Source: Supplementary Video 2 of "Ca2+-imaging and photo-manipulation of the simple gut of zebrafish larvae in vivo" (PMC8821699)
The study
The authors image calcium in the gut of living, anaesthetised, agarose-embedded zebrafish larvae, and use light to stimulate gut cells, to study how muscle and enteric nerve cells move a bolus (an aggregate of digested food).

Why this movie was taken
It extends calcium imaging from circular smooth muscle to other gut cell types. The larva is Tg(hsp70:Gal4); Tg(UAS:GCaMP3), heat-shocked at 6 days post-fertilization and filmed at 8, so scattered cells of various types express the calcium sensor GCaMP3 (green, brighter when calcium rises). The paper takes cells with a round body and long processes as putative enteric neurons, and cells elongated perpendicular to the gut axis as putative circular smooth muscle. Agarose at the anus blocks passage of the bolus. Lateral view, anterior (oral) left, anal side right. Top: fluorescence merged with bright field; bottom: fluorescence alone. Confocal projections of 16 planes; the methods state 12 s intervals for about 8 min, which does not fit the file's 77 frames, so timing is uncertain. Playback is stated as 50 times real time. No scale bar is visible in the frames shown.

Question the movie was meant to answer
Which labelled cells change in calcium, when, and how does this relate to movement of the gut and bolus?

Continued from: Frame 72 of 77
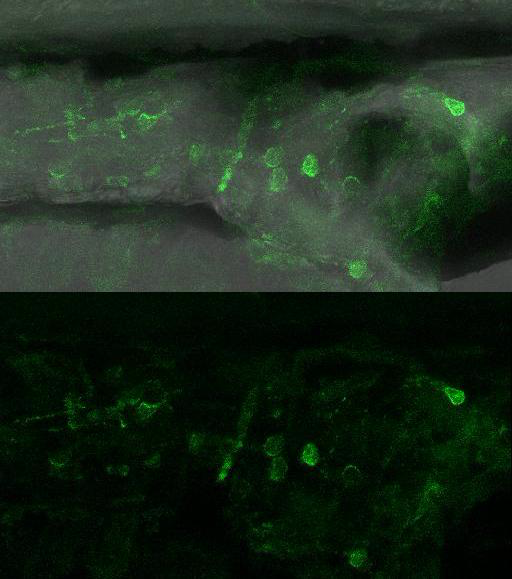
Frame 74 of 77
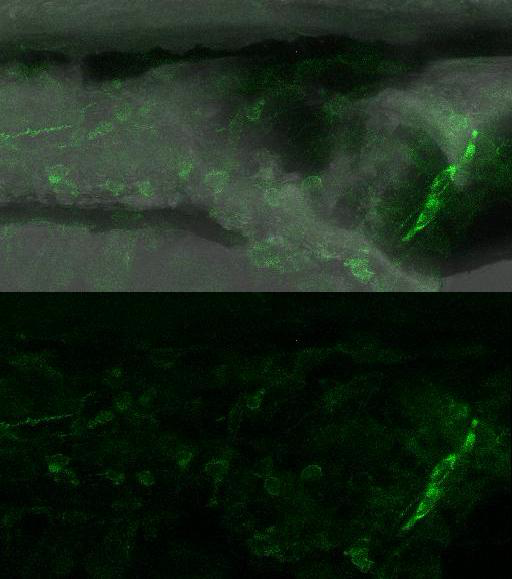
The hindgut recoils from its ninth drive in two steps, with mechanical return first and anal muscle calcium second. In the first step, the contents spread back orally and the dorsal fold re-forms as the oral transverse cell, most rounded cells and anal dorsal cell dim, as expected if oral drive ends and trapped pressure pushes back. The putative anal circular muscle is still a weak, diffuse streak.

One frame later it flares along nearly the same line, with a thin parallel strand and darker ovals, probably nuclei of cells joined end to end. Since the contents and fold have moved little meanwhile, this is among the better cases for a real calcium rise, though a shift in depth could still sharpen it. The order favours a delayed response to stretch or released inhibition over contraction that starts recoil. It does not hold in every cycle: after the fourth and fifth drives the rise had begun during the return, and after the sixth and eighth it was weak.

A beaded far-oral process also rebrightens while nearby cell bodies stay modest, suggesting recoil-phase neural activity. The ventral cell is back at its resting level but shows short projections, supporting its neuronal candidacy.

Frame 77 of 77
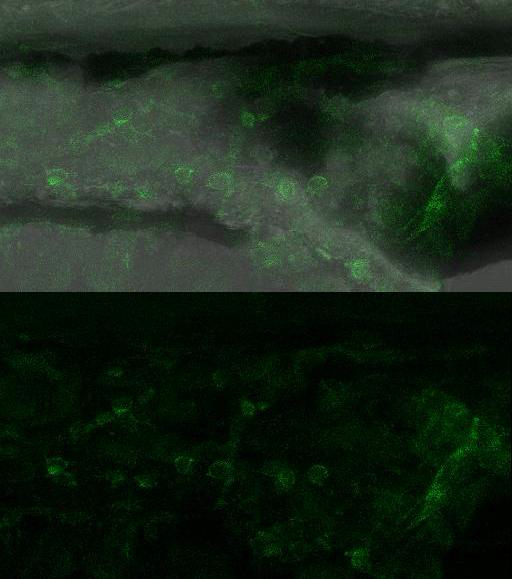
The hindgut rests after its ninth drive, and putative anal circular muscle clears its calcium without starting another movement. The main spindle fades over three frames almost in place, while the contents stay oral and the dorsal fold stays closed. This slow fall again outlasts the one-frame far-oral flash, which is gone at once, though the blurred final outline suggests some loss of focus.

As that decline begins, a second elongated strand briefly lights up along the oral face of the fold, with the spindle still in place. The short elongated cell in the eighth drive was therefore more probably a separate muscle cell than the displaced spindle. The ventral cell's small neighbour and a hooked process then brighten for one frame, but no drive follows, so local neuron-like activity is not a sufficient trigger.

The movie ends with contents retained: oral activity accompanies drives, anal muscle calcium mostly follows recoil, and causation remains untested.

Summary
The hindgut is a muscular tube whose enteric nerve cells, single or paired rather than grouped in ganglia [PMC7859111], in gut generally excite muscle oral to a bolus and relax muscle on its anal side. Calcium lets muscle contract and marks neuronal firing. After a quiet start, this hindgut made nine drives toward the plugged anus, beginning at about frames 10, 13, 17, 25, 30, 40, 45, 55 and 71. Intervals were irregular; frame numbers are safer than seconds because the interval is uncertain.

In a typical drive, contents moved anally while rounded cells, beaded processes and a transverse, putative circular muscle cell oral to the bolus brightened. Beside that muscle cell the ventral wall was drawn inward, by about a tenth of the gut's depth in the strongest drives (17, 25, 30), as expected of a tightening oral ring; rounded cells over the bolus hardly moved along the gut. Within one to three frames the oral signals fell and the contents returned, probably pushed by trapped pressure and wall recoil. A putative anal circular muscle spindle then usually, but not always, brightened. Between drives, calcium also rose without gross movement (frames 52 and 60–68). By frame 77 contents and wall were near their starting posture: vigorous activity produced reversible displacement, with no evident net transit.

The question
The movie answers partly. Putative oral circular muscle, several rounded cells, neuron-like processes and an anal dorsal cell rise with anal displacement and inward pull of the oral wall, though muscle can lag rounded cells (55–56). The anal spindle is usually weak at full displacement. It brightens strongly around or soon after return in six cycles (15, 19, 27, 31, 47, 74) but little after the first, sixth and eighth drives (12, 41–44, 57–59). The ventral cell rises before visible movement in four drives (16, 24, 29, 39) and in the first moving frame in the other five (10, 13, 45, 55, 71); it gains nothing more at full displacement. Correlation is therefore clear, but cause is not: sampling is coarse, moving cells change focus, only one edge of the oral ring can be followed, anal narrowing is not visible, and cell types rest on shape.

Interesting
First, the anal muscle's calcium often rises around recoil, but can fail to follow it (41–44, 57–59) and can rise while contents stay oral (52, 64–66). Return clearly came first in the ninth cycle (73–74), whereas in the fourth and fifth the rise had begun during return (26, 31). Rebound, stretch or local pacing could combine; in mouse colon, descending inhibition delays contraction ahead of an advancing one [PMC8355373], so released inhibition is plausible but untested here. I am confident that the link to recoil is loose, less so in the mechanism. Faster volumetric imaging with a calcium-insensitive reference, plus nerve block or controlled stretch, would test it.

Second, the ventral cell flares almost in place, early in all nine drives. It could be an early enteric neuron or a stretch-sensitive cell; its rises before any visible wall movement favour the first. It also rose moderately without an immediate drive (27, 58), so a small rise is not a sufficient trigger. Confidence in its early activity is high, in its identity and role low. A neuronal marker, single-cell ablation and targeted light stimulation would help.

Third, far-oral branched processes flash between drives and during recoil (27, 48, 68, 74), and the strong flare at 68 triggered no immediate drive. They may carry subthreshold or inhibitory signals; I am fairly confident they are neurons, but their output is unknown. Tracing them, stimulating them and recording muscle would distinguish these.

